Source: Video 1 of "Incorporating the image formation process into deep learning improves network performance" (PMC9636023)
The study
The authors build a neural network, Richardson–Lucy network (RLN), that computationally removes blur (deconvolution) from 3D fluorescence microscope images, and test it on simulated objects, cells, tissues and embryos.

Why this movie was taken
It is a test on a living cell over time. A human osteosarcoma cell (U2OS) carries mEmerald-Tomm20, which labels mitochondria; no drug or other treatment is described. It was filmed with a dual-view light-sheet microscope (diSPIM, 0.8/0.8 NA). The network had been trained on volumes from a different cell with the same label. Left: raw data from a single view. Right: the RLN output computed from it. Top: XY (lateral) maximum-intensity projection; bottom: XZ (axial) projection. The far-right panels enlarge the boxed areas; in each pair the upper appears to be raw and the lower RLN (not labelled). One volume every 3 s; the printed clock runs from 00:00 to 09:48 min. Scale bars 10 µm, and 2 µm in the enlargements.

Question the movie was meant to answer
How do the mitochondria look, from above and from the side, in the raw and the processed images over time?

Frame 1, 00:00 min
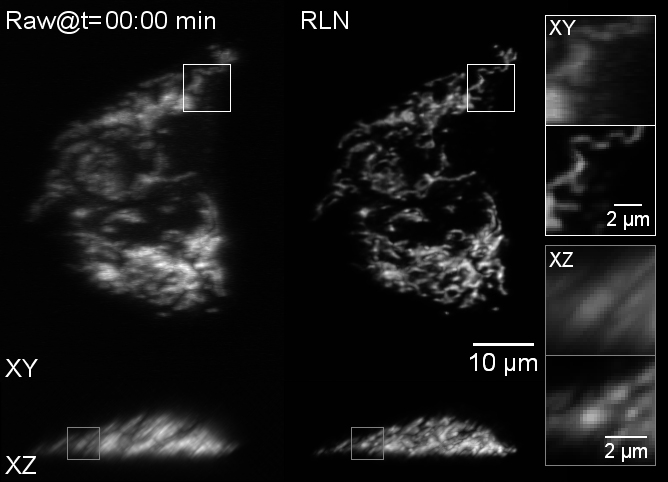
This U2OS cell maintains its mitochondria as a dynamic tubular network, here outlined by mEmerald-Tomm20, a receptor of the outer-membrane complex that imports proteins made in the cytosol. The label reports where mitochondria are and their shape, not their membrane potential or ATP output. In mammalian cells generally, mitofusins and OPA1 fuse mitochondria, Drp1 divides them, and kinesin and dynein carry them along microtubules, so shape and position can change within seconds to minutes. With no treatment, the movie follows this ordinary remodelling and tests whether single tubules can be followed from above and from the side.

At the start the network is mostly elongated and interwoven rather than broken into fragments. Mitochondria crowd into two dense territories on either side of a sparse central region, which probably includes the nucleus, although no marker confirms it. A lone tubule reaches into that region, and in the XY enlargement a thin, kinked process runs outward toward a small peripheral cluster, probably along microtubules. From the side, mitochondria fill a low dome about 7 µm high that thins at its edges, as expected of a spread, adherent cell. The raw slanted streaks are single-view axial blur, not aligned mitochondria; RLN resolves them into compact spots and short segments.

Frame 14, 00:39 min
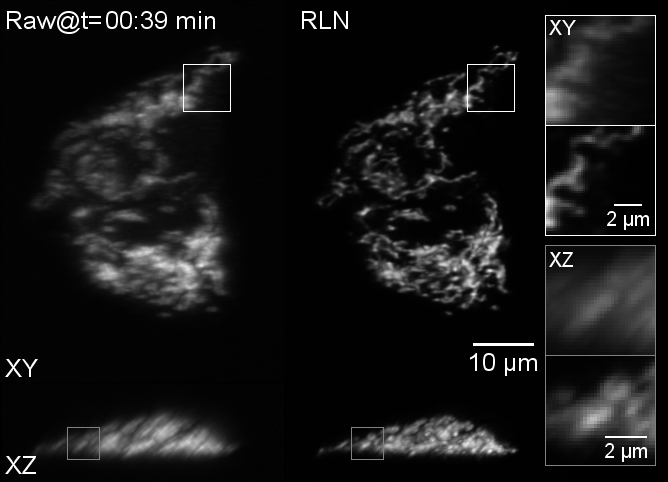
The cell keeps its mitochondrial network in place while remodelling it locally: over 39 s the two dense territories, the lone tubule between them and the low dome seen from the side all persist, but individual tubules bend and shift. The clearest changes are at the thin margins. The small outer cluster beyond the kinked process loosens from a compact clump into a more drawn-out group, and mitochondria at the opposite tip shift by roughly 2 µm and lose their trailing, string-like arrangement. Motors pulling along microtubules could do this, as could movement of the cell edge, which is unlabelled here.

In the XY enlargement, the kinked process keeps its course while its outer stretch becomes straighter and fainter, and a short side branch near its base lengthens and bends. The faint stretch is not proof of division, because a thinned or out-of-line tubule could look the same. In XZ, neighbouring spots change shape and spacing, but crossing tubules overlap in projection, so these do not establish fusion.

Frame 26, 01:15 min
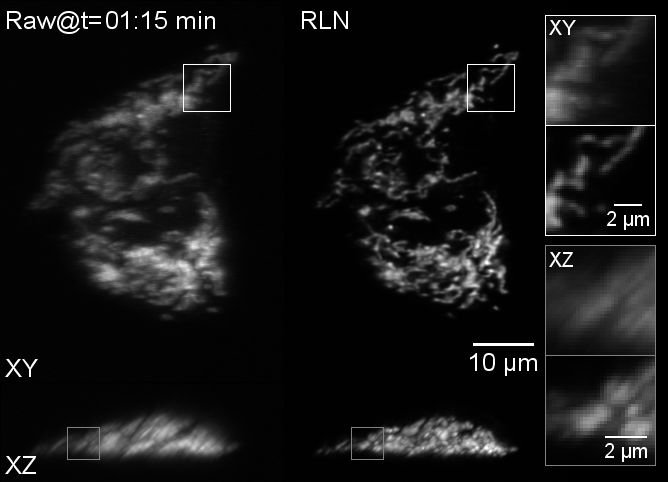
Mitochondria at the cell's thin outer tip are being redeployed while the bulk of the network holds position. In the XY enlargement, a straight tubule about 4 µm long now reaches from the peripheral cluster back toward the cell body, across cytoplasm that held no visible mitochondria at 00:39. Most of this advance comes in the last 12 s, after little change there, at about 0.2 µm per second. That speed and straight course fit motor-driven pulling along a microtubule, probably by dynein if the plus ends face the periphery. A tubule swinging sideways as tension is released could look similar, because the piece was briefly hooked near the kinked process.

The kinked process still joins its base to its middle piece, although that link has just begun to thin. Its outer stretch meets the middle piece only through a dim kink, but that kink was as dim at 00:00, so no new division is shown. A very thin bridge, or two mitochondria lying end to end, would fit equally well. The side branch persists. In XZ, spots still shift without a resolvable event, and the dome is unchanged.

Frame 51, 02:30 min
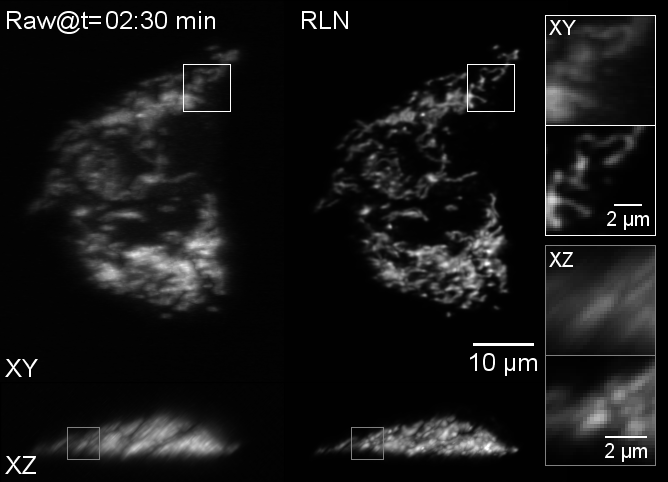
The inward run of the outer mitochondria ends in contact with the kinked process and then slowly reverses. In the XY enlargement, the straight tubule advances about another 1.5 µm and by 01:21–01:24 reaches the lower end of the process's middle piece, closing a triangle. It has withdrawn about 1 µm by 01:51, then creeps back further, becoming shorter and bent. Over the same minute the far end of the peripheral cluster moves outward by about 0.6 µm. Both ends therefore drift toward the periphery, much more slowly than the inward run. Snapping back of a stretched tubule alone would not move the far end outward, so opposing kinesin-type motors or an advancing cell edge are plausible; neither is labelled. Mammalian mitochondria carry adaptors that bind both kinesin-1 and dynein (PMC8319186).

The outer stretch of the kinked process meets this tubule near its outer end, and the two form a hook that rounds into an arch by 02:30. Lasting contact makes mitofusin-mediated fusion plausible, but Tomm20 shape alone cannot distinguish fusion from close apposition or overlap. The link between the process's base and middle piece thins steadily and is faint by 02:30, which could be constriction before division or stretching. The side branch becomes longer and more distinct.

The two dense territories, the lone tubule and the dome persist, so remodelling remains local, with no general fragmentation.

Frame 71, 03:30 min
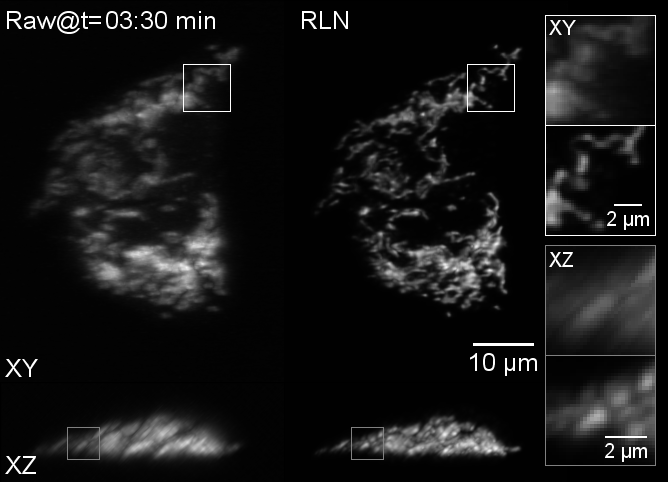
The outer mitochondria now behave as if mechanically linked. Mostly between about 03:03 and 03:12, the arch in the XY enlargement flattens into a wavy line joining the outer stretch of the kinked process to the peripheral cluster, while the inward-pointing end of the former straight tubule shortens to a spur at a three-way meeting point. The cluster's far end moves about another 0.5 µm outward over this minute, so an outward pull, from motors or the cell edge, probably flattened the arch. Staying in contact through this reshaping makes fusion more likely, although tubules lying along the same microtubule could also remain aligned. The link between the process's base and middle piece weakens further and now looks like a gap, so division there is plausible but unproven.

The side branch straightens, and from about 03:10 a small spot appears beyond its tip, lying close to it by 03:30. It could be a tiny mitochondrion arriving or the end of the branch swelling or pinching off; no separation was seen.

At the edge of the opposite dense territory, a tubule bends its free end into a hook. Overall network layout and the dome are unchanged; XZ spots only fluctuate.

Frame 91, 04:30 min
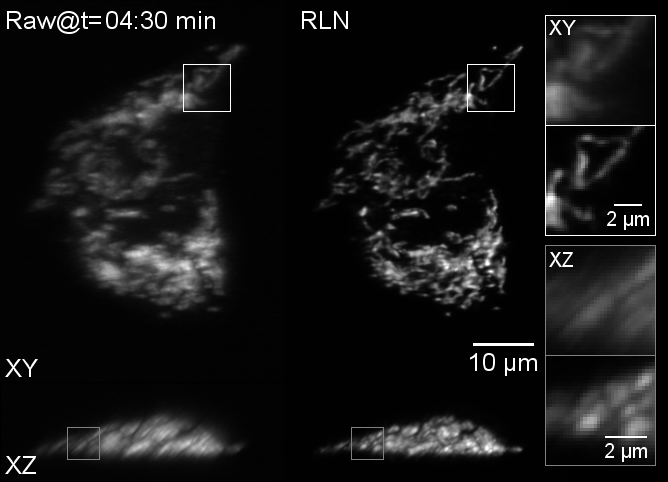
Mitochondria at the outer tip are pulled inward again, in a second brief burst after a quiet stretch. Until about 04:09 the wavy line and its short spur barely change. Then, in the XY enlargement, the spur becomes a straight tubule about 4 µm long, its inner end advancing roughly 3 µm in 20 s (about 0.15 µm per second) to nearly touch the middle piece of the kinked process and close a triangle. The peripheral cluster thins into a drawn-out strand as this happens, so material is probably being drawn from it. The repeated, similar course favours intermittent motor pulling, probably dynein along the same microtubule track, over recoil alone.

The wavy line still meets the tubule, but the part beyond the contact has lengthened. Either the tubule slid past, which weakens the case for fusion, or a fused branch was stretched.

The side branch shortens and bends, and its neighbouring spot is no longer separate, so lasting division is unsupported. The opposite hook unbends within seconds. Overall layout and dome persist.

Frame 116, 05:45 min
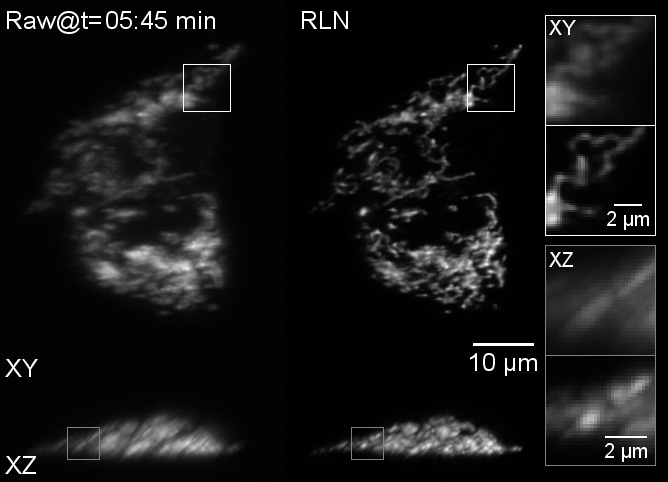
The second inward pull on the outer mitochondria holds for about a minute before it slackens. In the XY enlargement, the straight tubule's inner end stays beside the kinked process's middle piece, often touching it, until about 05:39. At 05:42–05:45 the tubule abruptly buckles, along with the line joined to it, and its inner end starts to swing less than 1 µm clear. Buckling with little retreat suggests that tension dropped through motor detachment or slackening, while most of the pulled-in length stayed put. The two still meet at the same junction, which favours fusion or firm tethering over sliding.

From about 05:15, a faint strand reaches from the kinked process's base toward its middle piece, and by 05:45 the gap looks bridged. This weakens the case for lasting division: the pieces may have re-fused, or a thin bridge may have come back into view. The side branch thins to a faint thread with a spot at its tip, still not a proven separation.

At the opposite territory, the free tubule end bends right over and extends about 3 µm into the sparse region by 05:15, probably along a microtubule. Its connection to the stalk below weakens by 05:45. The overall layout and dome persist.

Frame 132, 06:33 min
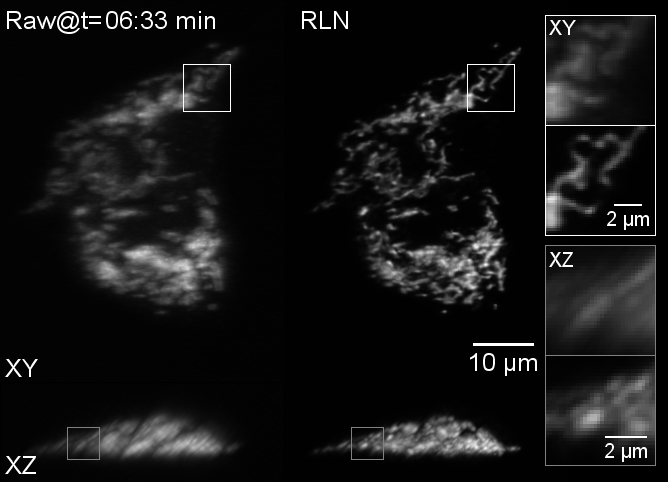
A piece of the opposite territory's network breaks its visible connection with the rest. The bent-over tubule, weakly joined to its stalk at 05:45, is separated by a gap in every volume after about 06:03, and the gap also appears in the raw view. About 15 s later the piece folds back on itself and by 06:33 is shorter. Separation and then collapse fit division followed by loss of tension, because in other cells pulling force promotes mitochondrial division (PMC10998583). Drp1 is not labelled, and a very thin bridge could remain.

In the XY enlargement, the outer mitochondria sway beside the kinked process with no third inward pull, bent and still joined to the wavy line. The kinked process's base runs into its middle piece as a continuous tubule, and from about 06:06 this link is about as strong as at the start. Lasting division there is therefore unlikely: re-fusion or a thin bridge that was never cut both fit, and Tomm20 cannot separate these. The side branch brightens again along its length and still carries a spot at its tip. It probably has a swollen end rather than a fragment pinching off.

Overall layout and dome persist, with no general fragmentation.

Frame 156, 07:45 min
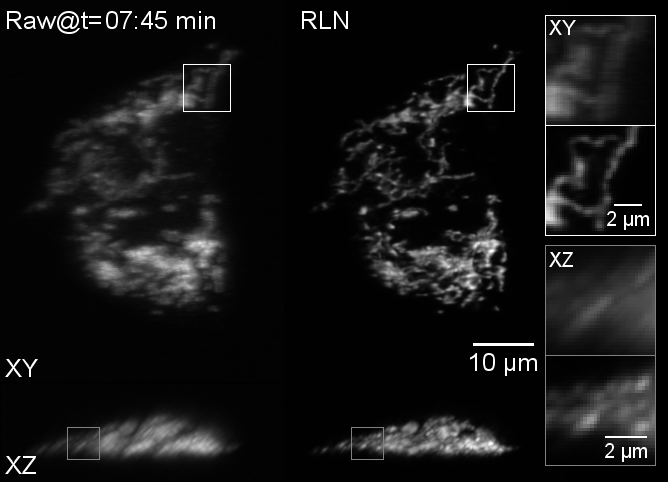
The outer mitochondria make a third long inward run, and this one brings them into contact with the side branch. In the XY enlargement, the bent tubule straightens and its inner end advances about 3 µm between 06:36 and 06:51 (roughly 0.2 to 0.25 µm per second), passing the branch tip by about 06:45. The peripheral cluster's far end moves inward by nearly 1 µm and the cluster dims as the tubule lengthens, so the mitochondria are being drawn inward, probably by dynein. The earlier runs ended at the kinked process, whereas this one passes beside it, so the tubule may have switched to another microtubule.

The tubule then slides back about 1 µm and by 07:12 meets the branch tip in a rounded corner. A smaller run of about 1 µm at 07:24–07:33 carries its end past the branch again, leaving a short spur by 07:45. With the faint wavy line, these mitochondria outline a nearly closed loop. Persistent contact, despite movement, makes tethering or fusion plausible, but no exchange of contents is tested.

The separated piece at the opposite territory folds up without rejoining, and the gap beside it widens to about 1 µm, strengthening the case for division there. Overall layout and dome persist.

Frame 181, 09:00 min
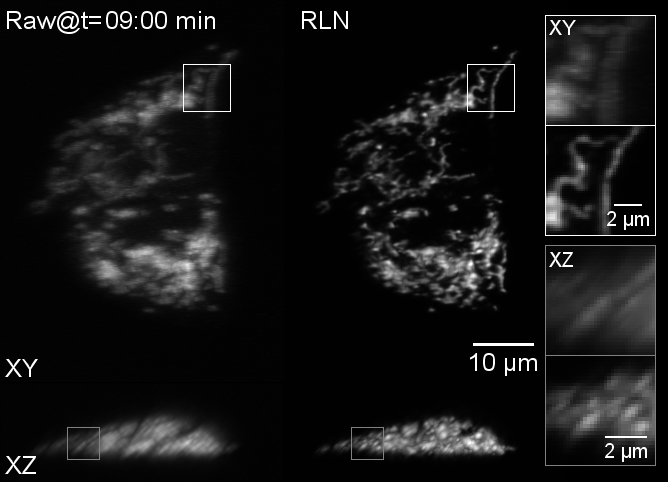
The outer mitochondria let go of the side branch and make a fourth long run inward, so the contact between them was transient. In the XY enlargement, the tubule slides back and by 08:09 tubule and branch form one rounded corner without the spur. At 08:12–08:15 a short inward jump of under 1 µm carries the tubule past the branch and they part. They touch again near 08:30–08:33, and by 08:36 have separated once more, the branch drawn back into a short zigzag. Brief fusion followed by division, known as "kiss-and-run" in other cells (PMC3359327), could explain this, as could a tether that gave way under tension. Tomm20 cannot decide.

The freed tubule looks broken in several processed volumes, but the raw view shows a continuous band, so these breaks are probably not divisions. Between about 08:42 and 08:51 its inner end advances more than 2 µm, at about 0.25 µm per second, to its furthest point so far, and by 09:00 it is already easing back. The peripheral strand thins, consistent with pulling, probably by dynein, and stretching. The kinked process remains continuous from its base, further weakening lasting division there. Overall layout and dome persist; XZ spots only fluctuate.

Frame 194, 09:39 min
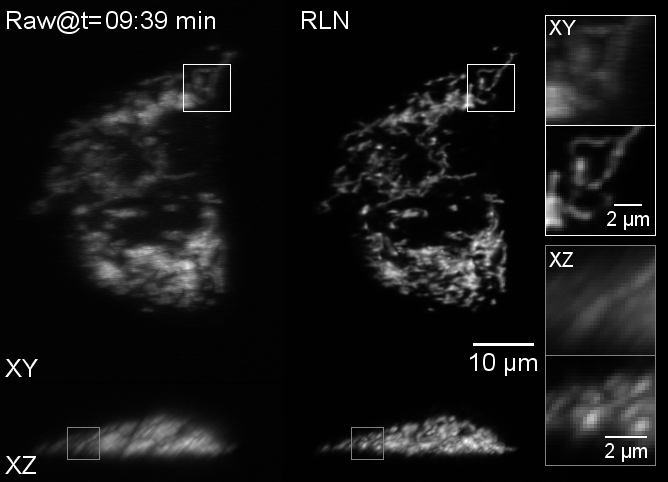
The fourth long inward run reverses, and the outer mitochondria reconnect in a different pattern. In the XY enlargement, the outer tubule slides back about 1.5 µm between 09:00 and 09:24, staying largely straight, then retreats nearly 2 µm more by 09:39. The steady first stage, slower than the inward runs, fits an opposing pull or drag better than a sudden elastic snap; the motors themselves are not visible.

From about 09:27 the tubule's inner part appears forked. One limb curves sideways to the lower end of the kinked process's middle piece, while the other still reaches the side branch, so the mitochondria outline a small ring. By 09:39 the second limb is only a faint, curled extension beside the branch. It may be a piece of the tubule's inner end left there through fusion and division, but lengthening of the branch or overlap could look the same.

The kinked process's base, continuous with its middle piece since about 06:06, appears to separate from it between about 09:12 and 09:21. Division or a bridge too thin to detect both fit. Overall layout and dome persist, so this remains local remodelling without general fragmentation.

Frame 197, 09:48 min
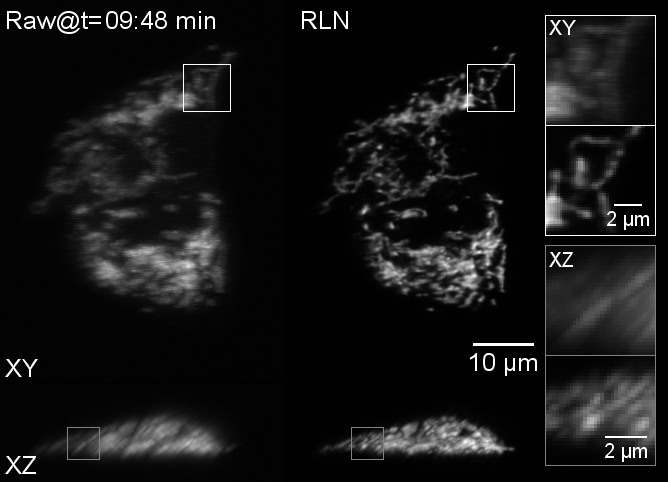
In the last 9 s, the outer mitochondria appear to start inward again beside the side branch. In the XY enlargement, the faint curled extension parts from the branch by 09:42, leaving a short straight branch and a separate spot. By 09:48 that spot has drawn out into a straight piece over 1 µm long, pointing inward almost in line with the outer tubule. The raw view shows tubule and piece as one band whose inner end advances about 1.5 µm, close to the pace of earlier runs. This weakens my suggestion that the branch itself had lengthened; the piece is more likely the outer tubule's own inner end, being pulled along the same probable microtubule path. The narrow dim stretch between them in the processed view therefore may not be a real break, although the raw view could blur over a small one. With so few volumes, the full extent of this run cannot be judged.

The tubule still meets the kinked process's middle piece, and the gap toward the base persists. Overall layout and dome are unchanged to the end, so remodelling has stayed local, with no general fragmentation.

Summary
This untreated U2OS cell keeps its mitochondrial network in place while continually remodelling its edges. Two dense territories, a lone tubule between them and a low dome persist from 00:00 to 09:48, without general fragmentation. Tomm20 reports outer-membrane shape and position, not function. In mammalian cells generally, microtubule motors, mitofusin/OPA1 fusion and Drp1 division drive such remodelling.

Most clear events occur at one thin outer tip. A tubule makes four long inward runs, ending near 01:24, 04:30, 06:51 and 08:51, and shorter ones near 07:33, 08:15 and 09:48. The long runs reach roughly 0.2 µm/s; the tubule later slackens or slides back, often more slowly, which suggests intermittent pulling, probably by dynein, against an opposing pull or drag. The first two runs end at the kinked process; from 06:45 the tubule passes beside it and meets the side branch, parting at 08:15, touching again at 08:30 and later. The kinked process's base link thins from 01:15, is faintest around 03:10–05:12, is restored from about 06:06 and is lost again after 09:12. At the opposite territory a bent tubule separates from its stalk by about 06:03 and does not visibly rejoin. Fusion and division are plausible throughout but unproven.

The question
Partly answered. From above, raw mitochondria appear as blurred patches; RLN shows thin tubules, gaps and junctions that can be followed between volumes, as in the XY enlargements at 02:30, 05:45 and 07:45. The raw view supports the large events: it shows the same inward runs at the same times, and the gap at the opposite territory after 06:03. It does not support every small break: near 08:21 RLN cuts the outer tubule where the raw band is continuous. From the side, raw mitochondria merge into slanted streaks, whereas RLN shows spots and short segments within the same dome, about 7 µm high at every time. Continuity over time is convincing for XY tubules but weaker in XZ, where overlap hides individual events. Without a sharper independent image, the movie cannot prove that every faint bridge or gap is real.

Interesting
1. Outer mitochondria repeatedly run inward fast and then slacken or slide back, and after 06:33 take a different course. After the first run the cluster's far end also drifts outward, by more than 1 µm between 01:30 and 03:30. Opposing motors, a moving cell edge or elastic tethers could explain this. I am confident of the repeated movement, but unsure of its cause. Co-image microtubules and the cell edge, then acutely inhibit dynein or depolymerise microtubules.

2. The kinked process loses and regains its base link at about the same place over minutes, while the opposite tubule's separation lasts to the end. The first could be division and re-fusion or a thin bridge; the second is the better candidate for true division, perhaps under tension. My confidence is low for the first and moderate for the second. Image Drp1, and photoactivate a matrix marker on one side to see whether it crosses; super-resolution could check for bridges.

3. The lone tubule stays extended into the sparse region for nearly ten minutes while outer mitochondria move. It may be anchored, perhaps to microtubules, ER or the nuclear surface. Its persistence is clear; anchorage is a guess. Label these structures, then cut the tubule's base with a laser and see whether it recoils.

